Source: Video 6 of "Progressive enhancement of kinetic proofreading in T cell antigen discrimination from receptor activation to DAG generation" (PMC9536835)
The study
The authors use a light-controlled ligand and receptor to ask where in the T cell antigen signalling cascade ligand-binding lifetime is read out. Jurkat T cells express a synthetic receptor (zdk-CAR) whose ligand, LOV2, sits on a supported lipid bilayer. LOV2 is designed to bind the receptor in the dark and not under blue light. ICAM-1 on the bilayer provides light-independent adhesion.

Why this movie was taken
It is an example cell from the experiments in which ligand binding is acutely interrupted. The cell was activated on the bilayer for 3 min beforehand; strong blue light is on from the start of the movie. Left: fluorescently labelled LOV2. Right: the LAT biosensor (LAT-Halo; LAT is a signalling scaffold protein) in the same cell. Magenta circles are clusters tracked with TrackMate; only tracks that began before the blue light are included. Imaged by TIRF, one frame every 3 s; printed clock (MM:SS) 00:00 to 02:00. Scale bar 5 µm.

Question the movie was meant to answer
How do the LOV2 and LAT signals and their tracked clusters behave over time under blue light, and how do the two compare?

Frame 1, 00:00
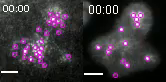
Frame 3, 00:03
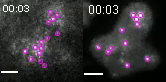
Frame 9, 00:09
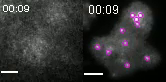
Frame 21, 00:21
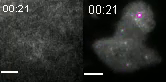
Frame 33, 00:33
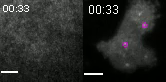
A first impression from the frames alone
LAT clusters surround the densest LOV2 mass, which itself holds no tracked LAT cluster. Seen: at 00:00 about half a dozen tracked LOV2 clusters crowd the middle of the lower contact. The LAT tracks of that region lie around this group, on its side, upper and lower flanks, and none lies inside it. The upper group differs, because there LAT and LOV2 clusters overlap. Established: in mature synapses the central receptor accumulation is poor in active signalling and peripheral microclusters signal. Inference: after 3 min this CAR may already have made a ligand-rich, LAT-poor centre, so LOV2 brightness would not report signalling and the LOV2 track count would include receptors that no longer drive LAT. The notes report unpaired LOV2 clusters but not this arrangement.

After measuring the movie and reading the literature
LAT spots beside, not inside, densest ligand patch
In one T cell, the five ligand clusters in the most crowded patch have no tracked LAT cluster on them, but so few spots could look like this by chance and the patch is not short of LAT signal.

The test this idea most needs, radial LAT and LOV2 profiles from raw images of many cells with a phosphorylation marker, cannot be run here: one movie, one cell, has both LAT and LOV2.

After three minutes on the bilayer, the lower part of this cell holds a crowded patch of bound LOV2. The first reader saw LAT clusters around it and none inside, and suspected an early ligand-rich, signal-poor centre. The drawn layout is real; the inference is not supported.

I read 27 tracked LOV2 and 13 tracked LAT clusters at 00:00. Eleven of 13 LAT clusters sit on a LOV2 cluster, against about three expected from random or shifted positions, so LAT forms where ligand is clustered. Five of five LOV2 clusters in the core lack a LAT track within 3 pixels. Yet 16 of 27 lack one anywhere, and LAT clusters at the upper and lower ends of the same mass lie on LOV2 clusters. Some unpaired group of five neighbours arises in 60% of shuffles over the cell and 31% in the lower region. The named five give p=0.042-0.054, but they were picked after looking. Paired clusters lie somewhat further out, not significantly (p=0.095-0.20), and the upper group leans the other way.

LAT signal is not depleted in the patch: away from circles it is 83.7, against 78.4 at the same depth in the lower contact, and stands at the 63rd percentile of 397 placements of the same shape. So it is neither a hole nor exceptional. A weak untracked LAT spot lies inside. Against my reading, no core spot is as bright as most tracked LAT spots, and LAT levels off where LOV2 peaks. I cannot say that core LAT is receptor-driven: its excess over the ring vanishes by 12-18 s of light but returns at 45-60 s.

In video 5, 14 of 21 LOV2 tracks have Zap70 partners and Zap70 follows LOV2, though it dips centrally. Videos 1-3 show scattered clusters with no evident central disc.

Figure 5B shows this cell with its tracks; the paper analyses only lifetimes. Its Discussion already says receptor and LAT clusters are segregated yet adjacent, after Yi et al.; binding events that make no LAT condensate, and LAT pre-clustering in Jurkats, are also published. Ordinary sparse LAT clustering beside ligand is the likeliest account (about 70%). A cSMAC-like centre is not excluded (about 8%); the Figure 5 track tables could test it.

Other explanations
1) Early cSMAC-like ligand-rich, signal-poor centre, about 8%. For: 5 of 5 core spots unpaired; LAT plateau; Zap70 dip in video 5. Against: LAT not depleted (63rd percentile), LAT tracks sit on LOV2 clusters at the ends of the mass, upper group reversed, no ligand disc seen in videos 1-3.
2) LAT output locally saturating with occupancy, about 15%. For: plateau of LAT with rising LOV2; the paper's own model saturates with occupancy (Fig 3). Against: unknown display scaling and free-ligand offset, one cell; TIRF geometry could flatten LAT too.
3) LAT clusters present but missed or filtered out by tracking, about 7%. For: weak untracked spot at (39,52). Against: nothing in the core is as bright as the main tracked spots.
Some LAT spots may be vesicular or receptor-independent; not testable here.

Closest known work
Nearest: PMC6336795 (opened, passages): in Jurkat cells TCR/ZAP70 and LAT form separate but adjacent domains within microclusters. Same: LAT next to receptor. Differs: sub-diffraction scale on anti-CD3 glass, not a several-micron mass. Left as new: only an unproven LAT plateau over one dense ligand patch.
PMC9718779 (opened, passages): a binding event either yields a LAT condensate or not (a priori 0.135 for MCC); Jurkats can show LAT pre-clustering. Same: many ligand-bound sites without LAT. Differs: primary T cells, isolated pMHC.
PMC6488292 (opened, passages): parent optogenetic CAR study; passages returned gave no LAT or central-pattern analysis.
Abstract only, not opened: PMC6821493 (LAT, SLP-76, Grb2 differ in cSMAC localisation), PMC3421155 (cSMAC on bilayers), PMC5964120 (plasma-membrane versus vesicular LAT).
The signal-poor cSMAC itself is established knowledge; its primary papers did not come up in my searches.

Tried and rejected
Automatic ring detection: false hits (40 and 19 circles instead of 27 and 13), so positions were read by eye. LAT/LOV2 ratio map: not made, unknown display scaling and free-ligand offset. Brighter LOV2 spots being LAT-poor in general: medians 160 paired, 173 unpaired, p=0.92. Misregistration: centres agree and LAT shifts destroy the pairing. My own first wording that the patch has the highest LAT and that its excess fades with the ligand: withdrawn after the placement test (63rd percentile) and the return of the excess at 45-60 s.

